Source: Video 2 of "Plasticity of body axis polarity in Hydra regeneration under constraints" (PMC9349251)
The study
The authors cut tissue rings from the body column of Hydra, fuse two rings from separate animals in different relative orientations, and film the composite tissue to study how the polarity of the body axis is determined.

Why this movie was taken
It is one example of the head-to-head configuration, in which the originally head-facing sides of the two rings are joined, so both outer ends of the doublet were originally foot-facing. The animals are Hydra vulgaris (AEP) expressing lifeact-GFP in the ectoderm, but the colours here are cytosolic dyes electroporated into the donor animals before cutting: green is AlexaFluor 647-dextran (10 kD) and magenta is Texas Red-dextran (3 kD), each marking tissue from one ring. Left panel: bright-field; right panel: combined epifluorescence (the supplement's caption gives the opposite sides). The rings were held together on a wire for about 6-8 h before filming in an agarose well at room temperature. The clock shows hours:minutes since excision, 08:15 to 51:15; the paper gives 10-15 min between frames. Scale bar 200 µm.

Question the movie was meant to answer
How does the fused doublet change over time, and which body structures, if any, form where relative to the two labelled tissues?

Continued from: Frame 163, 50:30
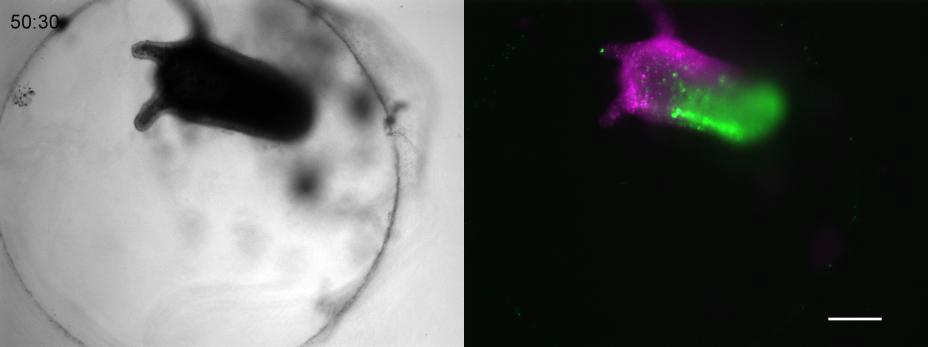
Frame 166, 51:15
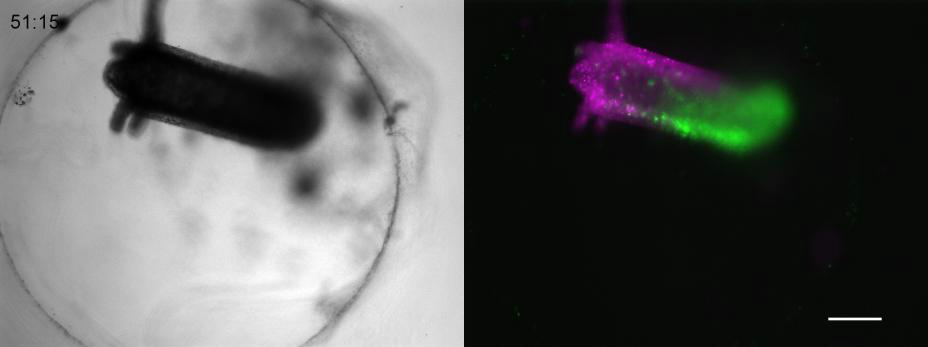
The new polyp now has one head with at least four tentacles, and its two donor tissues still contract as one column. At 51:00 three short tentacles ring the Texas Red end while a longer, defocused fourth extends out of the field. At 51:15, two lie side by side on one flank and the tip bulges beyond the whorl as a rounded dome, probably the forming mouth cone, though no opening is visible.

The column contracts and tips by about 50° at 50:45, swings back by 51:00, then lengthens from about 590 to 820 µm in 15 minutes, narrowing as it does. The AlexaFluor 647 end moves less than the head, consistent with a foot, but no basal disc is resolved.

The AlexaFluor 647 punctum moves with its tentacle at 50:45, favouring attachment or uptake over loose debris.

By the end, no head is visible at the junction or the AlexaFluor 647 end. The doublet has thus probably adopted the AlexaFluor 647 ring's polarity, with the Texas Red ring reversed.

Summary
The doublet is Hydra body wall, in which ectodermal and endodermal muscle layers probably work against each other while inherited polarity and Wnt-based organizer signalling (known from other work) guide patterning. At 08:15 the rings already formed one rounded body, with both dye domains adjoining. Until about 31:00 it contracted, stretched and rolled without a stable axis or recognizable structures. It shrank abruptly several times, and at 11:15 this coincided with cells appearing beside it, probably expelled from the lumen. From 31:45 it repeatedly lengthened across the graft border, roughly along both donors' original axes. It also swelled, reaching about 1,000 µm by 41:00–42:30 and a broad globe at 42:45, and had collapsed to a slim, dark column by 43:00. The AlexaFluor 647 end often tapered and came back to nearly the same spot in long extensions while the Texas Red end swept around, suggesting a weakly attached foot. By 47:00–47:30 the column was lifted off the floor. Possible buds appeared on the Texas Red end from 44:45, and definite tentacles by 48:15–48:30. At 51:15 at least four tentacles surrounded a domed tip, probably the forming mouth cone. The donor tissues stayed largely separate throughout.

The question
The movie answers the question partly. Head formation is clear: one tentacled head formed in Texas Red tissue, at the end away from the junction (48:15–51:15). No head is visible at the junction or in AlexaFluor 647 tissue. The foot is less certain. Lifting at 47:00–47:30 and pivoting suggest one at the AlexaFluor 647 end, but no basal disc is resolved and that end sometimes shifted. Because both outer ends were originally foot-facing, the Texas Red ring probably reversed its polarity while the AlexaFluor 647 ring kept its own. One doublet cannot show how often this happens, or why this ring reversed.

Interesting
First, the elongation axis recurred from 31:45, about 13 hours before the first possible tentacle bud. Inherited muscle fibres may set the axis before the head position becomes visible, as in excised tissue pieces (PMC8872179), or an unseen organizer may already exist. The order is fairly sure, the cause is not. Imaging lifeact-GFP together with a Wnt reporter would test this.

Second, the largest swelling and collapse (42:30–43:00) came about two hours before the first possible buds. Stretching by lumen swelling supports Wnt3 expression in Hydra spheroids (PMC8664257), and fluid escapes through tears at actin foci, chiefly the future head site (PMC11925399). Here the exit was not seen, and the timing may be coincidence. Blocking swelling with sucrose, and imaging the exit, would test it.

Third, the AlexaFluor 647 end seemed loosely attached before definite tentacles, most steadily at 41:00–41:30. A foot retaining its identity might influence where the head forms. I am moderately unsure, since debris could snag the tissue. Staining for foot peroxidase at several times, or removing that end early, would test it.

Fourth, AlexaFluor 647 spots lay in the Texas Red head from 48:30, one repeatedly at a tentacle tip from 49:00 to 50:45. They may be migrating stinging-cell precursors; engulfed or stuck debris is as likely. Tracking labelled interstitial cells, or repeating the graft with donors lacking them, would distinguish these.

